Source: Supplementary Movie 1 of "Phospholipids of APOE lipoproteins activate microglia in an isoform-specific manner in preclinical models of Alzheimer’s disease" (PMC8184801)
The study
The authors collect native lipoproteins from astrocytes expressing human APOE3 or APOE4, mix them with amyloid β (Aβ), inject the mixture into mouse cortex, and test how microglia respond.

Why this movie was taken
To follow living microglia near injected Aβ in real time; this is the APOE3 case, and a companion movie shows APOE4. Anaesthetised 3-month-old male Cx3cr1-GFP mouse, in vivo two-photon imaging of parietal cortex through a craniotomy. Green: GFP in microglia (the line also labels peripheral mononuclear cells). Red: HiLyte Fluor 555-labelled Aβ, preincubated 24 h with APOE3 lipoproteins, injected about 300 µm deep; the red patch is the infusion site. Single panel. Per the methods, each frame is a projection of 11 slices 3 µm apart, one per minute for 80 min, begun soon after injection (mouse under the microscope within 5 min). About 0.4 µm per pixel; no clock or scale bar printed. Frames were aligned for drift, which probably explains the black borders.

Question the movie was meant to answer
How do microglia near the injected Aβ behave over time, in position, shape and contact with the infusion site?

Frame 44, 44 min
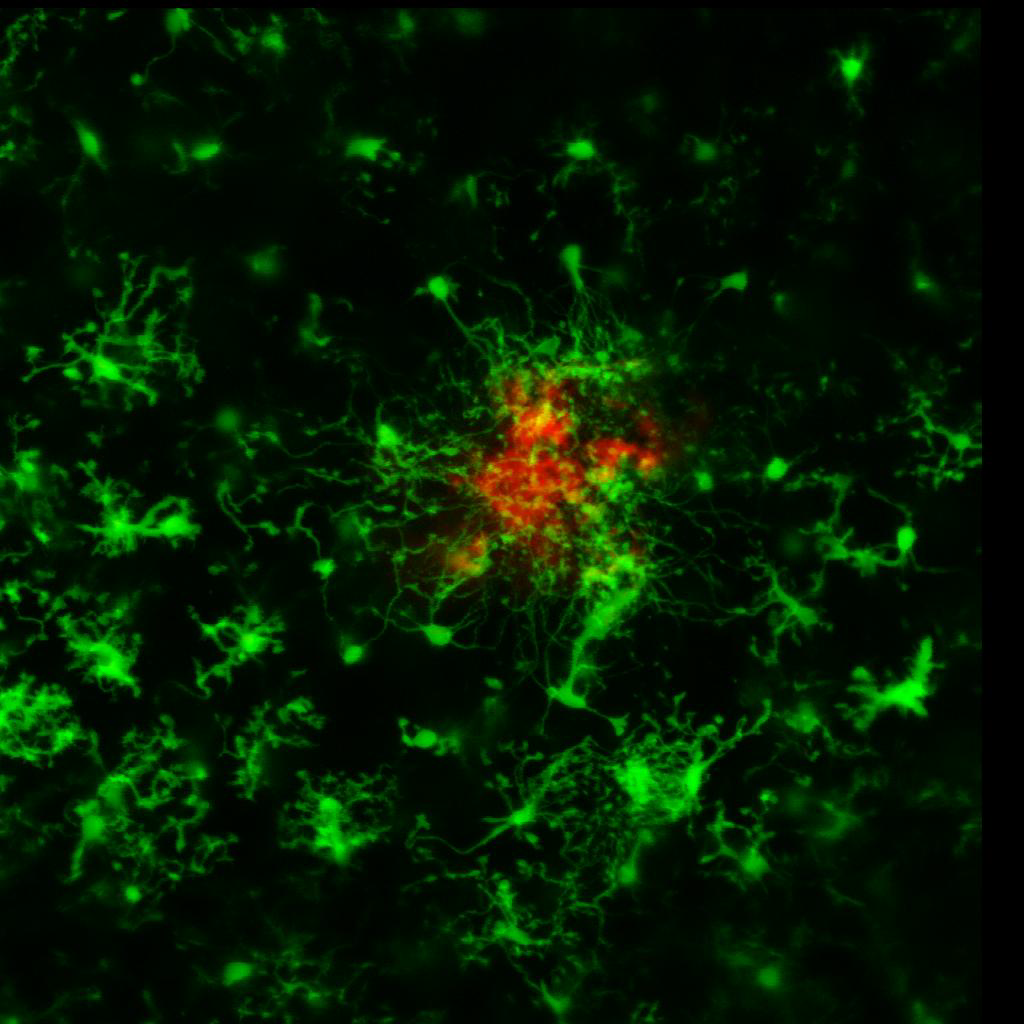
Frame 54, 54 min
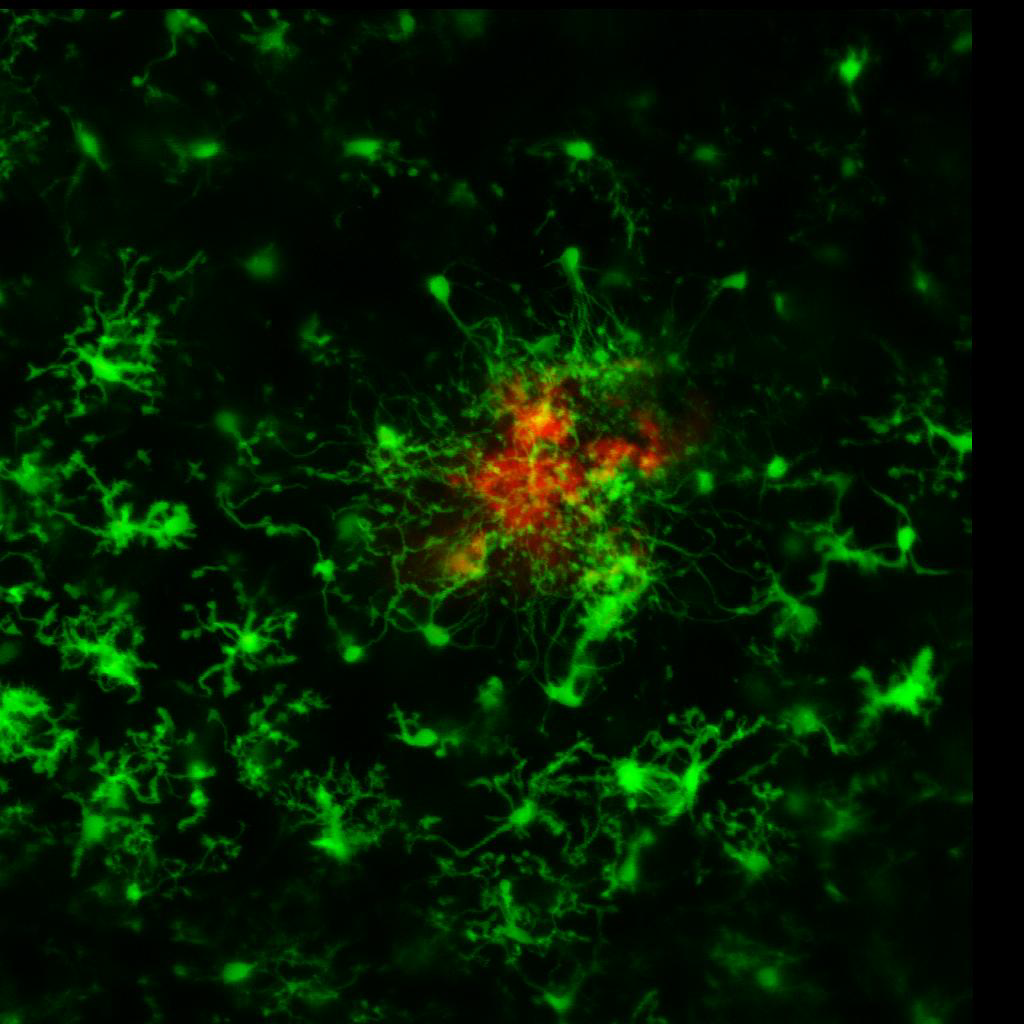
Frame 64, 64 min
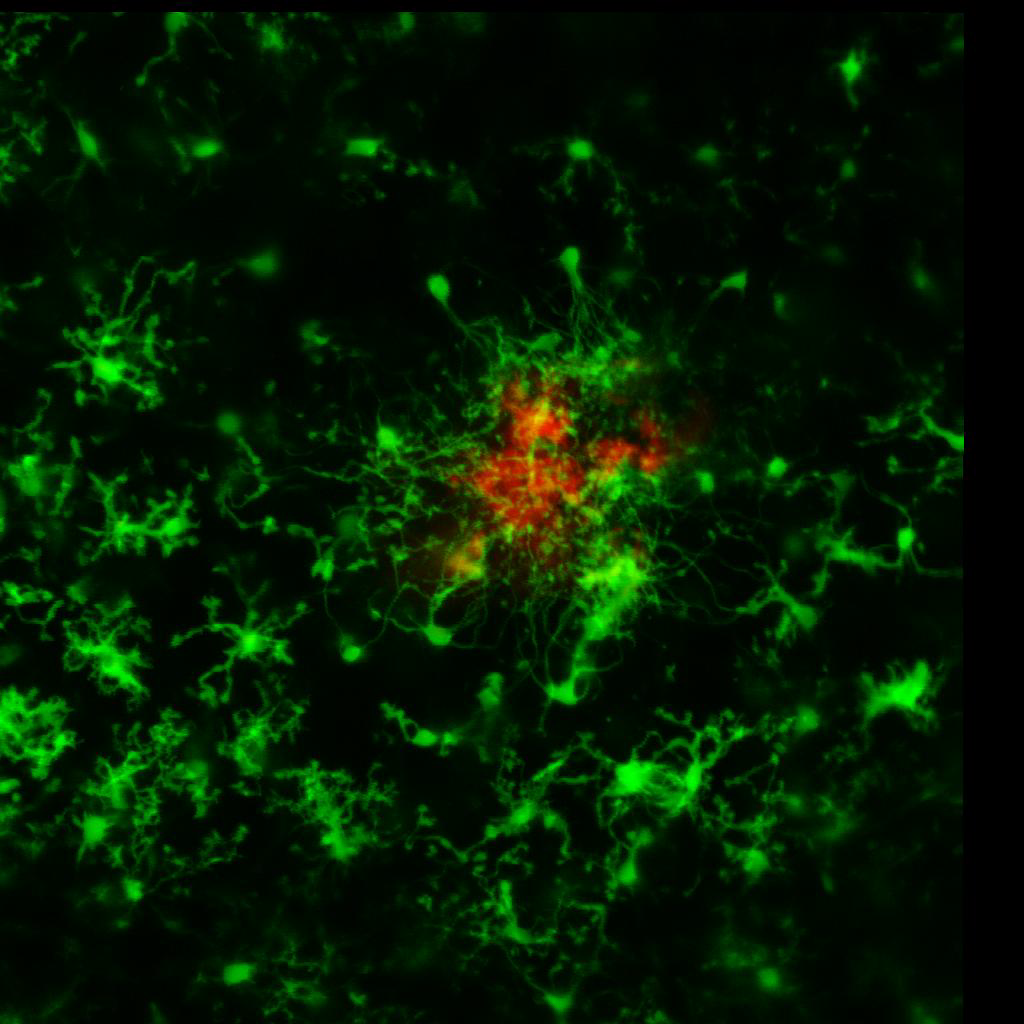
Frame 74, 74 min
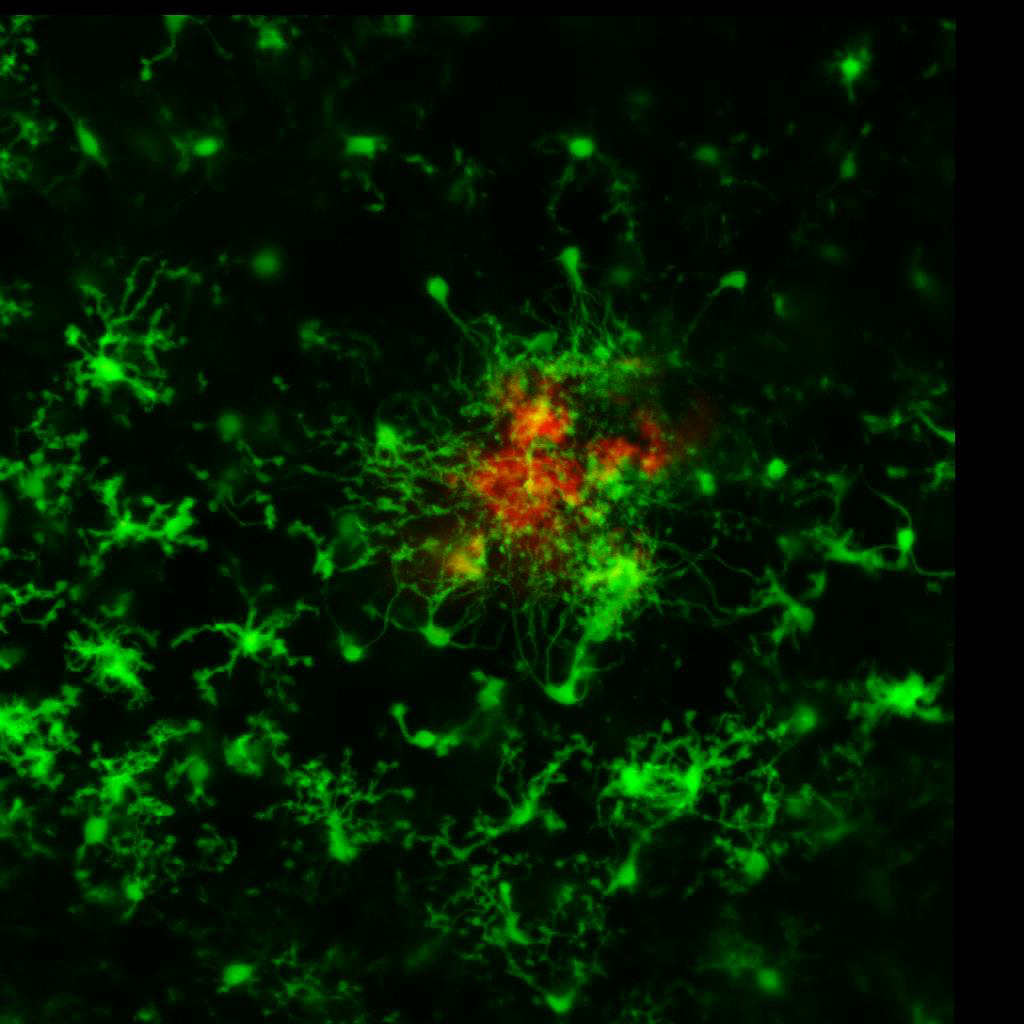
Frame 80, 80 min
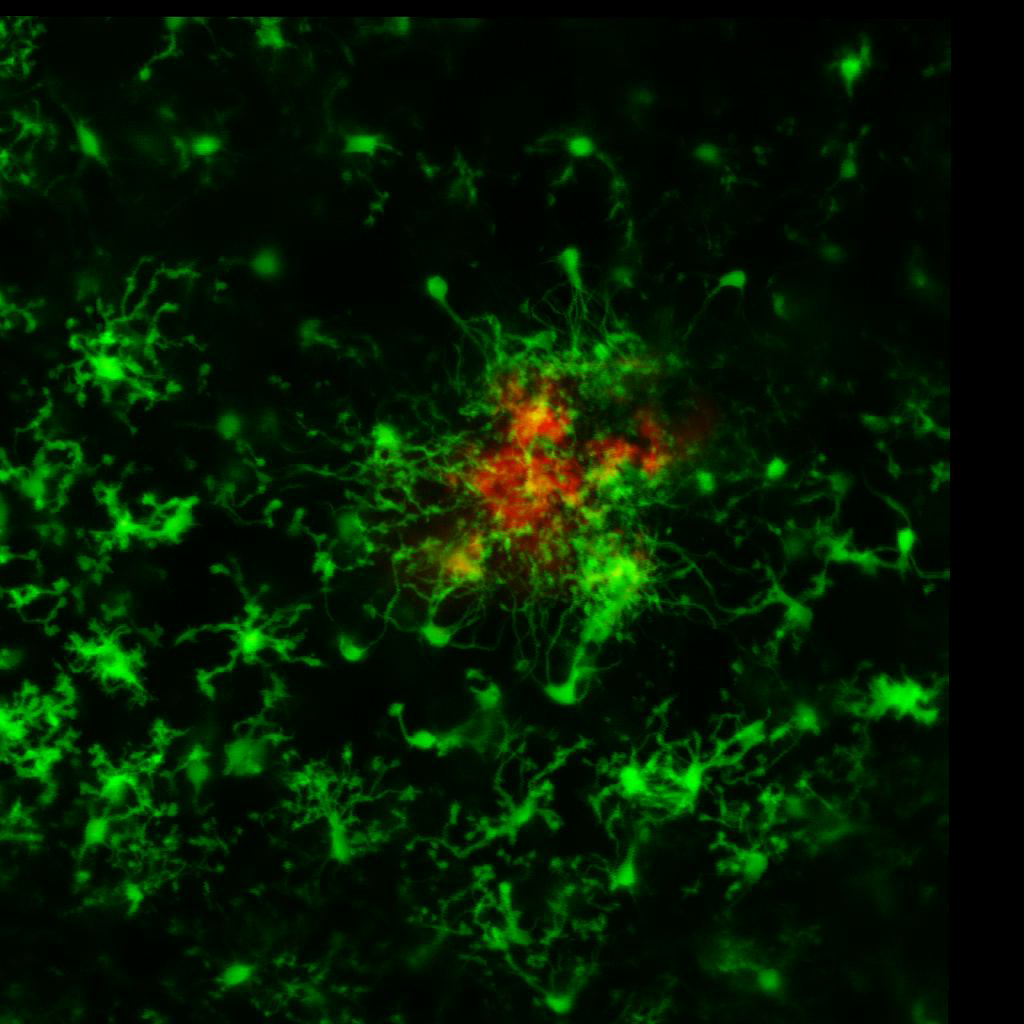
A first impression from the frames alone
Sudden convergence ends in a lasting basket around a roughly soma-sized space away from labelled Aβ. Seen: bulbous tips fill the gap between two cells from about 38 min and condense within minutes into a bright clump. The right-hand cell then keeps a set of near-parallel curved processes beside it, outlining a rounded, striped volume that lasts to 80 min. The other recruited tips withdraw, and the left-hand cell lets go at about 68-72 min. Known: focal ATP draws microglial processes within minutes through P2Y12. Inference: the curved ribs look more like a cage around a rounded object, such as a neuronal body, small vessel segment or dying cell, than a loose knot. This could be early enclosure of a stressed cell by one owner after a shared first response. The object is unlabelled and no injury is visible.

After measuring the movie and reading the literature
Microglia suddenly gather around a spot off-target
Far from the injected amyloid, microglial branches suddenly swept in from all sides onto one unlabelled spot and packed into a lasting ball about 12 µm wide; this looks like the known response to a small local distress signal, and three such gatherings were found in the companion APOE4 movie.

First, what could not be settled. Whether the curved ribs enclose a body needs single slices, and only sum projections are published. Simulated shapes gave a split answer: the brightness profile matches a fan of processes in 8 of 8 time windows, but the width bulges like a cage at a low threshold and after 70 min. The trigger cannot be tested either, since there is no vehicle movie and no marker of neurons, vessels, death or ATP.

What is seen is clear. Until about 38 min the site is a gap between two branched microglia. Tips then advance from right, left, above and below and meet by 43-44 min in one ball about 12 µm wide, which stays in place to 80 min. The right front moves about 3.6 µm/min over four frames. The site is 62-81 µm from labelled Aβ, depending on threshold. Far cells, drift and saturation do not explain it.

The shared response then relaxes only in part. Signal on the left falls about 43% from 43 to 50 min and regrows slightly, staying well above its start. The left-hand cell's last visible strand breaks at about 69-72 min (by eye). The right-hand cell stays attached.

Such gatherings occur in both movies: one in Movie 1, at least three in the APOE4 movie. Two of the four persist long, two of four show a striped soma-to-ball bundle. With one mouse per condition, nothing can be said about APOE type, or about Aβ as the cause.

The best reading is a known behaviour: process convergence on a local source, most like PMC5237828, which describes it in Cx3cr1-GFP cortex after seizures or glutamate and shows that it needs P2Y12. A closing front around a laser-killed cell is also published, at lower speeds; wrapping of swollen axons and infected neurons is known. What remains new is the setting, remote from the label and unplanned, and the persistence of at least 36 min. ATP, P2Y12 and a stressed cell are inference here.

The source paper prints the outcome without comment: the bottom 80-min AβE3 inset of Fig. 3d, and Supplementary Fig. 5e from 50 min. That inset is offered as an example of migration and directionality, yet the outgrowth heads about 58° away from the deposit's direction. It therefore shows a local event rather than approach to Aβ. Whether such events shift the paper's group averages was not tested.

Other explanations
1) Cage around a rounded body between the right-hand cell and the ball (first reader). For: bowed ribs, dark gaps, bulge at the low threshold and after f70. Against: centre-to-edge ratio outside the simulated cage range in 8 of 8 windows; a striped bundle also links soma and ball in Movie 2's first event. About 20%. 
2) Cell body moving into the slab. Against: the ball is assembled from inward fronts and far patches stay steady. About 3%. 
3) Distant Aβ capture. Against: target red stays near background, below a bright soma's bleed-through. Unlabelled or dilute material not excluded. About 5%. 
Triggers within the best explanation, none tested: photodamage or surgical injury (acute craniotomy, injection, 80 min of scanning; no bright spot precedes the response), about 40%; dying or stressed cell or vessel point unrelated to the laser, about 40%; altered neuronal activity, about 15%.

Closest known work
Nearest: PMC5237828 (opened). Same: processes from several cells converge on distinct spots in Cx3cr1-GFP cortex, in slices and in vivo; rare in naive cortex; P2Y12 needed. Differs: seizures or glutamate as trigger, transient, shown ending on dendrites. Left as new: an unplanned event after Aβ-lipoprotein injection, remote from label, lasting at least 36 min. 
PMC6513965 (opened): fronts closing at constant speed on a laser-ablated cell, including ketamine; differs in imposed injury. 
PMC4916329 (opened): migration to and wrapping of swollen axons in slices; differs in labelled, stimulated neuron. 
PMC6096730 (opened): microglia surround infected neurons through P2Y12; hours-scale, labelled target. 
PMC10929239 (opened): APOE4 slows process movement to ATP and injected Aβ-555 in slices; applied sources. 
PMC4553390 and PMC9674339: abstracts only, zebrafish engulfment of dying neurons.

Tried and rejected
Drift, repeats, saturation and a global brightness step. Labelled Aβ at the target. Rib geometry: brightness profile favours fan, width is threshold-dependent and sometimes cage-like, so undecided; the measurement was too noisy on Movie 2's first event. My first report gave only the threshold-90 widths as a clean taper; that was too strong. Left-cell release by maximum intensity failed; pictures used. Front tracking failed at f43 and f47 and reached past the ball at f44-46; only f39-42 used. Searches for ATP event sensors, adult dead-neuron removal and microlesion cloaking found no direct match; PMC7319765 not available.

